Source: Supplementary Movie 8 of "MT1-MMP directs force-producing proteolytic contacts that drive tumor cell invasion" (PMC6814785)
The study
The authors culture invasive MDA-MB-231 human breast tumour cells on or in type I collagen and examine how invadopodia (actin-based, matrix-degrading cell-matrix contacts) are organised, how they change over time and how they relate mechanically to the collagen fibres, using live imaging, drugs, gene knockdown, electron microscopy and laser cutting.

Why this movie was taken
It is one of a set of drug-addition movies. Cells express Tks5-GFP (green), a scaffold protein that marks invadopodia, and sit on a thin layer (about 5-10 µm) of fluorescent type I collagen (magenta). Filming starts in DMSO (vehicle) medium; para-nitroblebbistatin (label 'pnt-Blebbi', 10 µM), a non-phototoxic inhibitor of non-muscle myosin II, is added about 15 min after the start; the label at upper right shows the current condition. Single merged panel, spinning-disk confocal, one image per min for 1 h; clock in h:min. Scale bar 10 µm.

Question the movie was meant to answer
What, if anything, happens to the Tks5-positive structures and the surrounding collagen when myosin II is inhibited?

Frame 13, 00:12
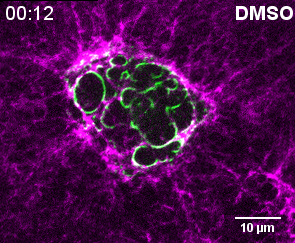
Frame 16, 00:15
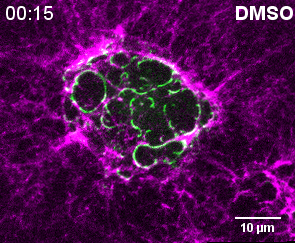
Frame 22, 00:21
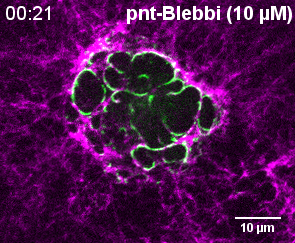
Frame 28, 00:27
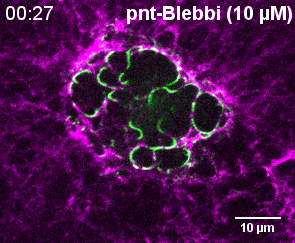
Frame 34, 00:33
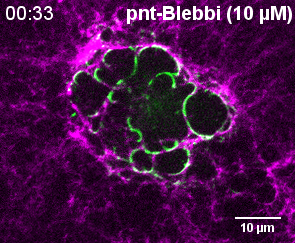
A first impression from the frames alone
A shared collagen wall reverses its curvature, as if the dominant push switches sides. Seen: up to about 00:21 the wall bows outward, away from the edge opening and into the small pocket. It is nearly straight around 00:24-00:25. From 00:27 it bows the other way, into the main opening, and it stays traceable throughout. Inference: relaxing tension could straighten a strand but would not carry it past straight into the opposite curve. A net sideways force probably changed sign. The flip coincides with the edge opening losing its inner partition and merging with the central one, while the pocket acquires a nearly complete Tks5 rim. Competition between neighbouring invadopodial rings, in which the one that loses its enclosure loses ground, would explain it. The earlier notes record the bulge but not the reversal or its timing. The drug was added a few minutes earlier, so it could contribute.

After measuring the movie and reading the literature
Collagen wall flips as Tks5 switches sides
In one tumour cell, a collagen strand between two expanding holes bowed one way, passed through straight and bowed the other way within about three minutes, while the invadopodium marker Tks5 moved from one face of the strand to the other; what drove the flip was not tested.

What cannot be settled comes first: no force was measured, there is no z-stack or laser cut of such a wall, and at one frame per minute it is impossible to say whether Tks5 switches first or follows the bending. The full event was seen in 1 of 3 walls traced.

Under this breast cancer cell, invadopodia line holes in the collagen and widen them. Neighbouring holes share a strand of collagen. One such strand, between a large edge opening and a small outer pocket, turned from bulging into the pocket to bulging into the opening.

That is real. The strand can be followed frame by frame in the collagen channel alone. Its curvature held near +0.12 per µm until clock 20, crossed zero at about 21 and was securely reversed by 23-24, reaching -0.23 by 35-37, about three minutes earlier than read by eye. The only focus or intensity step is five minutes before. Tks5 also changes face: slightly on the edge-opening side until 21, on the pocket side by 0.5-1 px from 22. Colour misregistration at this ring is about zero.

The likely reading is that both holes push and the stronger push changed sides. Wall speed, 0.23 µm/min, resembles invadopodial expansion and is about 13 times slower than published recoil, against simple release of tension. In untreated Movie 1 a wall is driven down, barely past straight, then back to strong curvature, so the drug is probably not required; but there Tks5 falls to zero offset without crossing, and two rims touch in the first half.

Evidence against is plain. The bottom wall of the same cell changed its Tks5 offset without reversing, and for a time carried Tks5 on its convex side. The proposed trigger, loss of the far partition, rests on one event one minute earlier, with the partition already partly open; in Movie 1 the ring that gains ground is the one whose inner arcs are dissolving.

The source paper reports that Tks5 and actin sit on the concave side and push, and that myosin inhibition does not stop expansion. The passages I read do not describe a reversal, and its model gives no push on a straight fibre. Supplementary Figure 7c,d, which belongs to this experiment, was not opened. Searches of open papers found no such report. What is new is one well-measured flip of a known pushing system; its cause is undecided. Next: many walls, faster and in depth, in control cells.

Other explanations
1. Elastic or viscoelastic release after the partition breaks. For: upper partition Tks5 drops 1 min earlier. Against: steady motion for 9 min at about 1/13 of published recoil speed, continuing past straight to -0.23 per µm. About 15% as main cause.
2. Tks5 only follows curvature while another force (surrounding gel, cell spreading, movement of the strand's ends) bends the wall. For: the two switch within about 1 min and their order is unresolved; Tks5 offset alone did not bend the bottom wall over. Against: Tks5 already rims the pocket's lower corner and outer edge before the flip (frames 18-21). About 20%.
3. Blebbistatin (added about 15-16 min, flip about 21) as a necessary cause. Against: the partial case in untreated Movie 1; the paper finds no effect on expansion. Since the only full flip seen is after drug, a contribution to size or timing cannot be excluded. Under 10% as necessary cause.
4. Two fibres at different heights, or the frame-16 focus step. Against: strand continuous in the collagen channel; the step is 5 min earlier. About 5% for the main wall; a larger worry for the first half of Movie 1, where two rims touch.

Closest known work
Nearest, opened: PMC6814785 (source): concave-side Tks5/Arp2/3 and outward push. What is left as new is one dynamic case in which the curvature and the Tks5 face both reverse.
PMC7480108 (opened by keyword): follow-up on TKS5/FGD1/CDC42; restates the curvature-dependent push and that straight TKS4 invadopodia push less; the matched passage has nothing on shared walls.
Abstracts only: PMC5765046 (podosome rosette fission; not two rings competing over a fibre); PMC8786978 and PMC8130409 (invadopodia-fibre model; invadosome review; no reversal in either abstract).

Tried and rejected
First wall trace jumped to a wrong strand; replaced by a seeded, time-continuous trace checked by overlay. First Movie 1 run failed on an index error; redone. Left-ring chromatic fit too scattered to use. A pre-drug reversal suspected by eye in the main movie's bottom wall was not borne out: traced curvature stayed positive and its Tks5 offset did not follow curvature. Pocket areas leak into neighbouring openings after about clock 38 and are not used. The tests the claim really needs (many walls, faster frames, z-stacks, cutting the far partition) cannot be run on these movies.

